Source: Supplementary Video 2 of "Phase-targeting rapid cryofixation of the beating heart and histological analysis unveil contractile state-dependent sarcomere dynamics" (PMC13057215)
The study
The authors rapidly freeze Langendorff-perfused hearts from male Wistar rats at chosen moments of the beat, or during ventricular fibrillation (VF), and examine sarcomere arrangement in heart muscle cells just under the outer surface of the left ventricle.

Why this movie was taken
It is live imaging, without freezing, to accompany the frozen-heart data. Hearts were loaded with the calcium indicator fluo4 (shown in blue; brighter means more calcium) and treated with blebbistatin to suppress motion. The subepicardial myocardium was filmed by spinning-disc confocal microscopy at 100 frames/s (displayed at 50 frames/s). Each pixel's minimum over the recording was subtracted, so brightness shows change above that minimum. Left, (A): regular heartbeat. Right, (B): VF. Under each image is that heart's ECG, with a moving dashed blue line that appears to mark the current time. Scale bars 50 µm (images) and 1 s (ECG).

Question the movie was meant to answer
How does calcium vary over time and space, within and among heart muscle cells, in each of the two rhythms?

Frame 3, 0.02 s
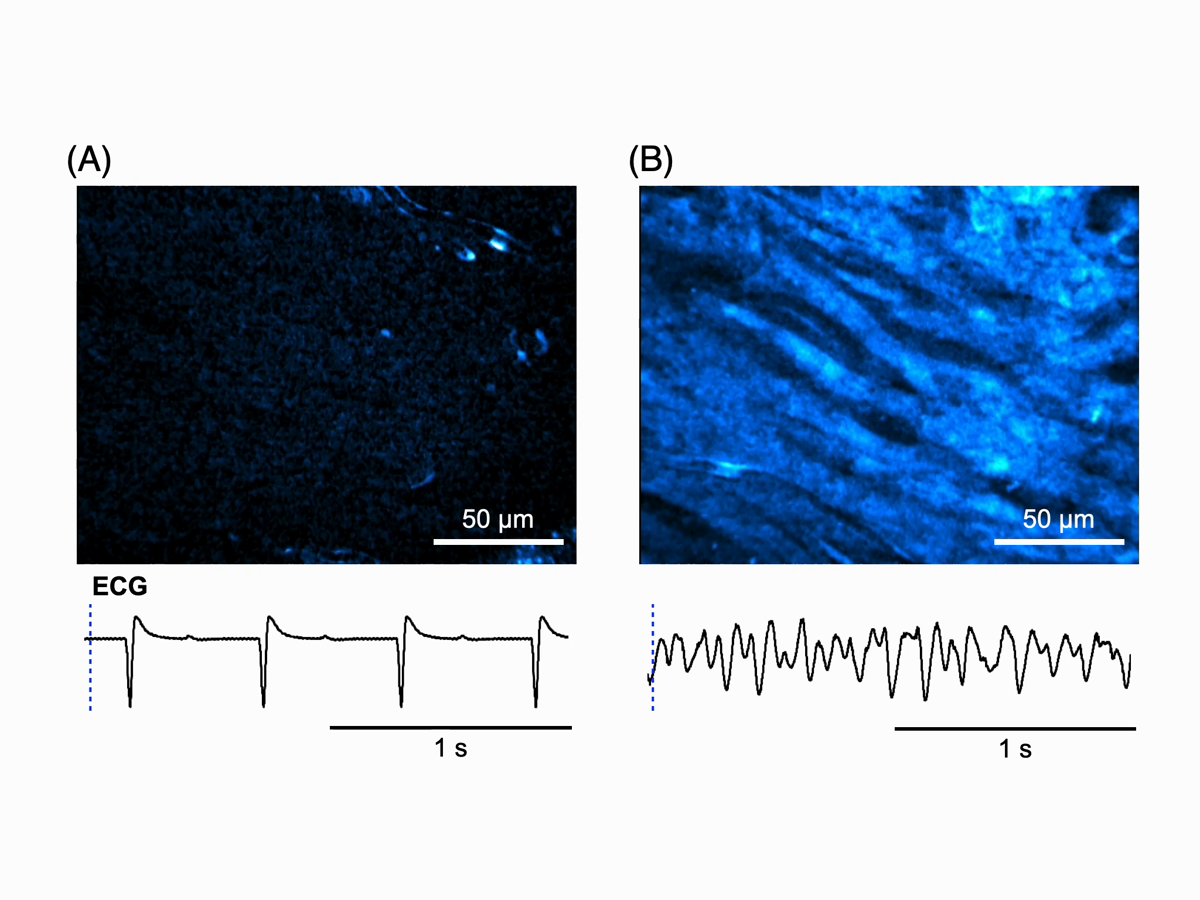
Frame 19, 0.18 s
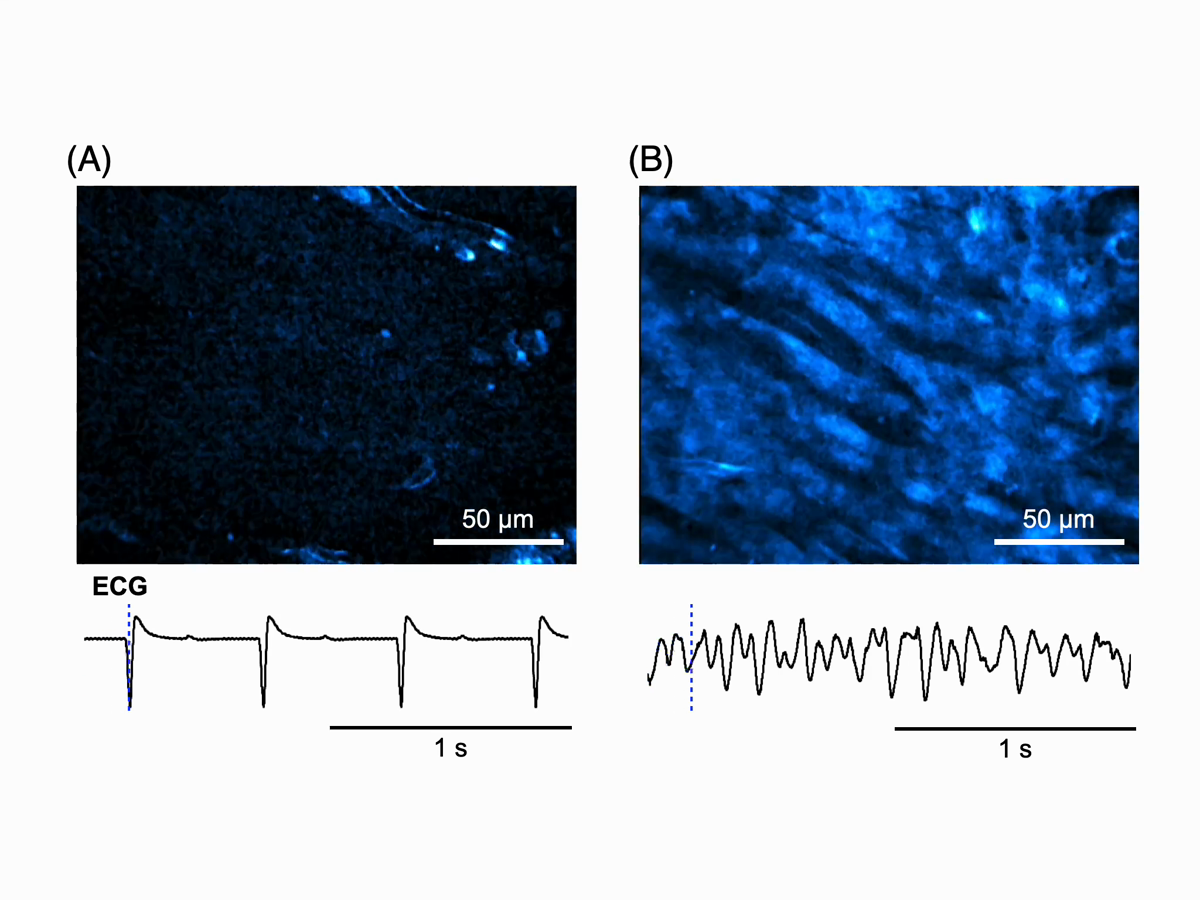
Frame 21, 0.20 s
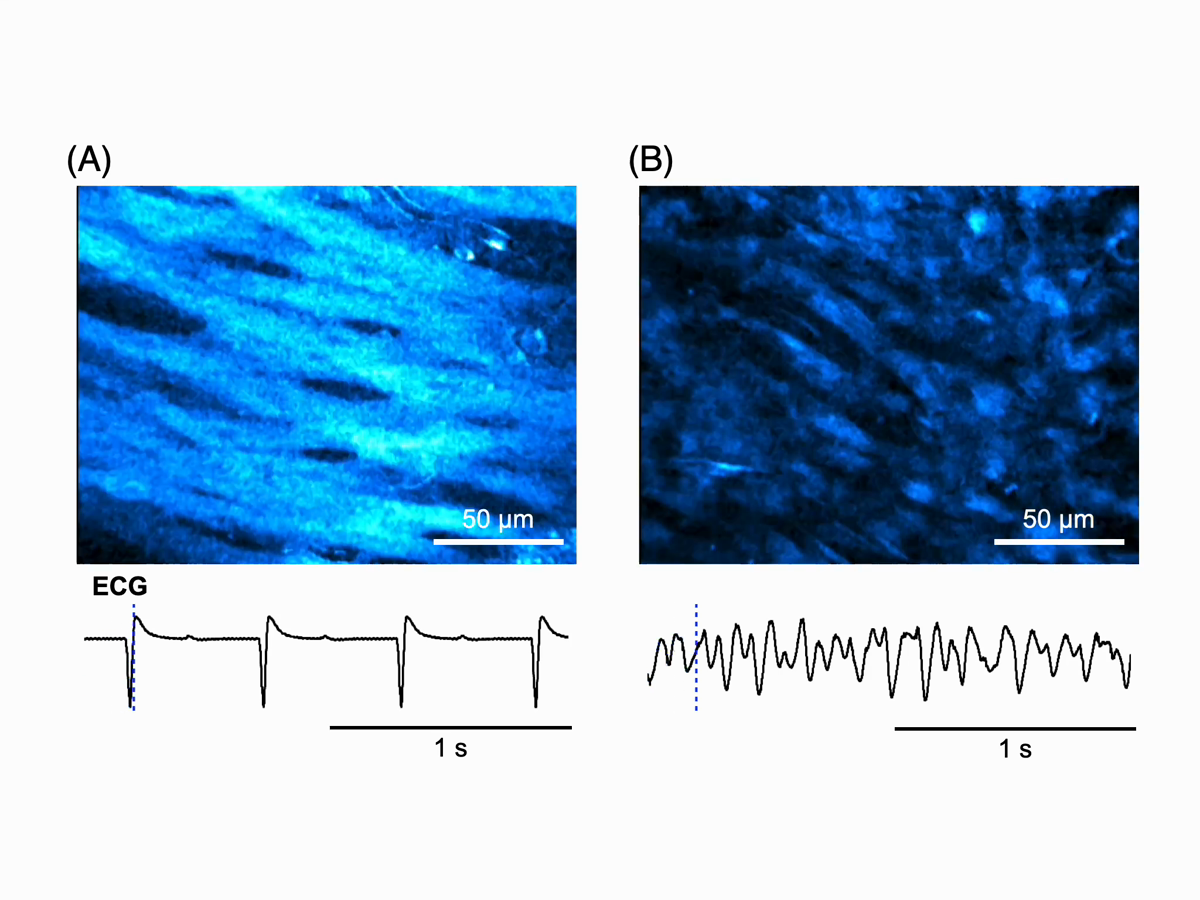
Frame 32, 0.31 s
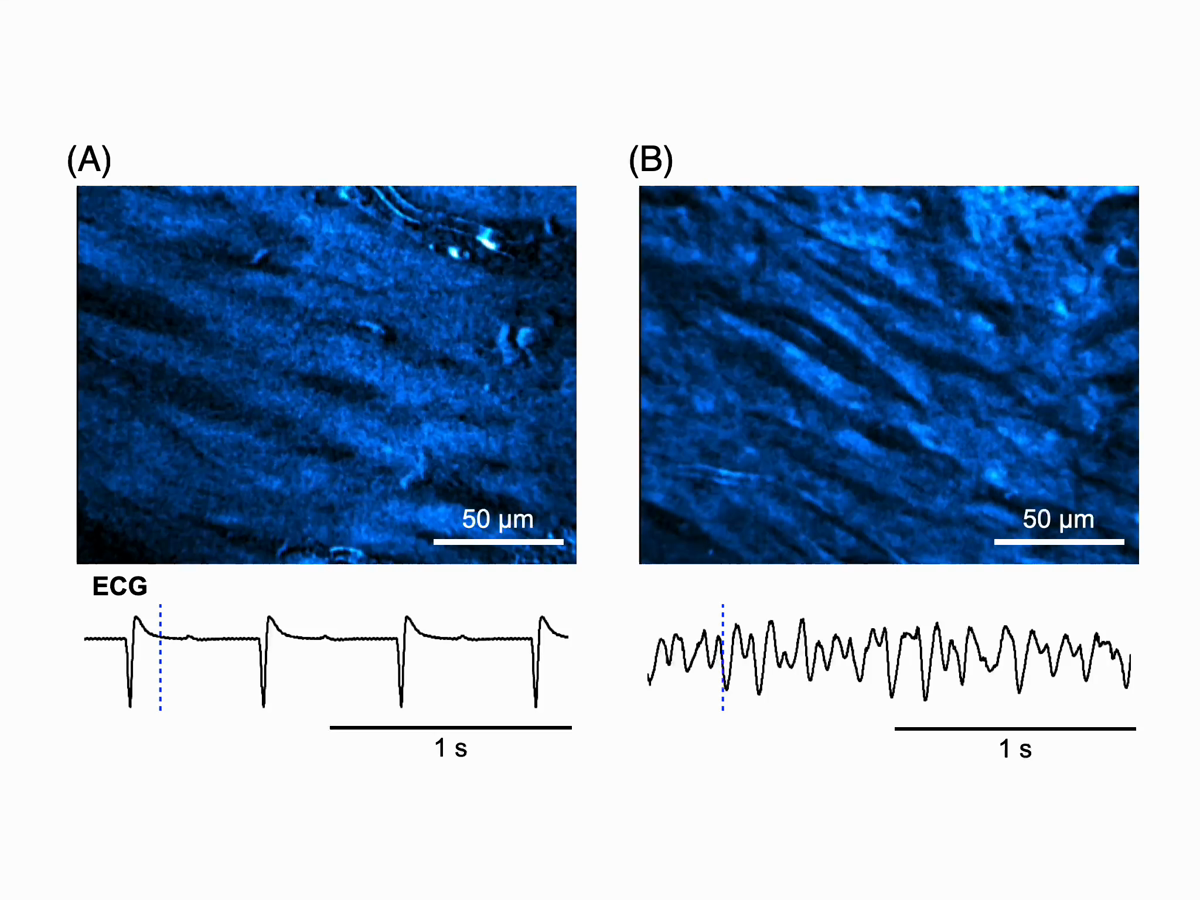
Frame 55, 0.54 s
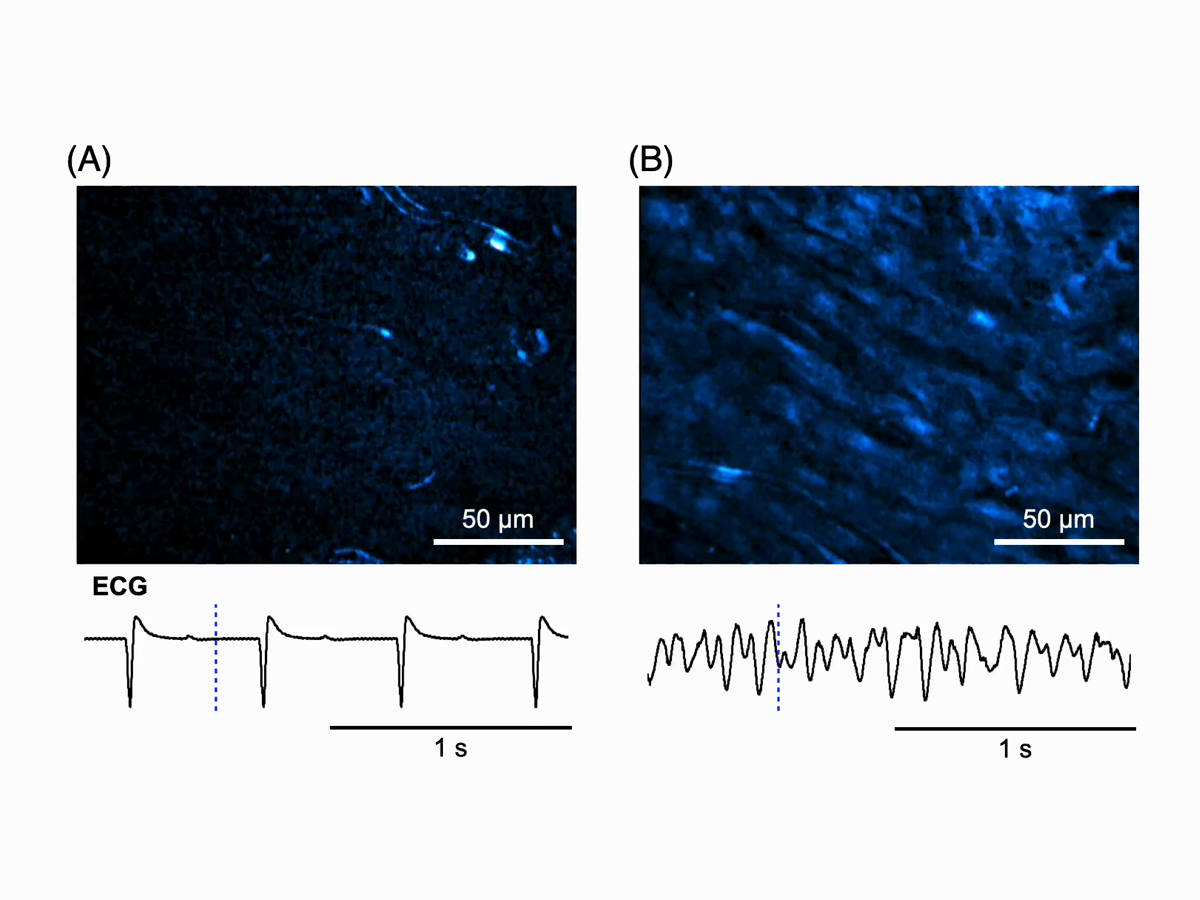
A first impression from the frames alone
Most VF release sizes rise and fall together across many cells. In VF, most strong, moderate and even some weak releases involve nearly the whole field, and the notes find most to be scaled versions of nearly the same spatial pattern. If each cell's own stores set release size independently, neighbours would be expected to drift out of step, with some large while others are small. Shared scaling instead suggests a common controller, such as the strength or shape of the arriving action potential, or store states kept aligned by shared activation history. It also means disorder at heart scale can coexist with local coordination over many cells, which matters when interpreting sarcomere variation in frozen VF tissue. The cause is inferred.

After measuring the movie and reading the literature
Fibrillating heart patch brightens and dims together
In one fibrillating rat heart filmed for two seconds, the size of the calcium pulse varies widely and mostly rises and falls together across a patch about 0.2 mm wide, but much of the agreement between neighbouring cells weakens once blurred background light is removed, and some weak pulses are only regional.

In fibrillation each patch of muscle is excited irregularly many times a second. Do neighbouring cells then also vary independently in how much calcium they release? The tests that would settle this, single-cell outlines and simultaneous voltage, cannot be run on this clip. The best available substitute weakened the claim: subtracting a local estimate of blurred light lowered the typical correlation between blocks from about 0.8-0.9 to 0.4-0.5, and to 0.26-0.44 in events with little movement.

What is seen is coordination of the patch. Of 25 releases, 19 raise at least 90% of 299 small blocks and 23 raise at least 75%. One common factor explains 76.5% of amplitude variance, against 7% when events are shuffled; it persists in the 14 low-motion events, at 69%. In 20 of 20 event-to-event steps where field amplitude clearly changes, at least 11 of 12 regions change the same way. The first reader's core observation stands at the scale of about 40 µm.

The stronger wording fails. Among eight moderate events, correlation runs from 0.60 nearby to 0.11 far apart. Regular beats repeat their pattern with 5-10% mismatch, while the 15 VF events above 32 units mismatch by 15-39% and weaker ones by more, though motion inflates this. Some weak events are regional: frames 30-31 spare the right side, frames 119-120 favour it. Adjacent blocks step oppositely in 6% of decided comparisons, mostly when the field hardly changes. Individual bright spots follow the field weakly (median r 0.25), although their sum follows it well (0.70). Dark gaps tracking cells at r 0.98 fit the loss of confocality described for thick hearts.

The likely cause is ordinary and untested: the patch is small beside an excitation wave, so its cells share timing and history. Strong releases tend to follow weak ones (rho -0.47), raw interval predicts nothing, and the link to pre-upstroke calcium is largely arithmetic. Action-potential shape and aligned stores cannot be separated.

The source paper uses this video to illustrate 'asynchronous, local' transients and waves, next to patchy sarcomere maps; it does not measure amplitude. The clip is dominated by patch-wide release instead, which does not exclude local waves. Concordant alternans and neighbour synchrony are known elsewhere. What remains new is a measurement at tens of µm during VF, from one heart, two seconds and no second calcium movie.

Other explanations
1. Out-of-focus light makes neighbours look alike: substantial contributor about 65%, sole cause about 15%. For: r falls to 0.54/0.39 after local background subtraction; gaps follow cells at r 0.98; lens NA 0.5; PMC4290493 warns of pinhole crosstalk in thick hearts. Against: a shared component remains (PC1 49%; 39% in low-motion events), and summed fine contrast scales with event size. Haze is itself tissue calcium, so regional coordination would remain.
2. Motion or focus shift creates the shared size: about 5%. For: shifts to 6.6 µm and visible sharpness changes. Against: 14 low-motion events give r 0.86-0.69. Focus shift was not measured separately. Motion does inflate the pattern mismatch.
3. Each cell's own stores set size independently: under 5% as a full account of the patch (76% against a 7% null). Substantial independent cell variation under the shared component is not excluded, about 50%, given the haze test and the moderate events.
4. Some weak events are regional partial activations or blurred distant waves, not scaled whole-field releases: about 55%.

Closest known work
Nearest, PMC4290493 (passages opened): spinning-disc calcium in adjacent myocytes of perfused mouse heart; 15-25% amplitude differences between neighbours, crosstalk warning; steady pacing and averaged beats, no VF.
PMC6516663 (passages opened): rabbit optical mapping, concordant versus discordant calcium alternans before VF; tissue scale, paced.
PMC6062622 (passages opened): neighbouring myocytes in rat trabeculae synchronise spontaneous release, proposed through shared refractory recovery; not VF.
PMC3390356 and PMC9842683 (abstracts only): alternans under oscillating cycle length; rat-heart confocal calcium waves after injury.
Left as new: a beat-by-beat amplitude-versus-distance measurement at tens of µm during VF, in one heart. Ten searches found none; older papers outside the open collection could not be checked.

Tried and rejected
Preceding interval as the controller: r -0.03, at most 0.26 after dropping weak events. Pre-upstroke calcium as the controller: mostly arithmetic. Conduction velocity: planar fits poor in 7 of 8 (r2 0.01-0.15; one 0.60), discarded. Decay frames as motion control: inconclusive because change sizes differ. Panel A early-window amplitude spread (CV 0.28) reflects sampling phase on the last beat; wider windows give 109-121. My earlier statement that no neighbours step out of phase was too strong: see 608 of 10,092 and 70 of 562.

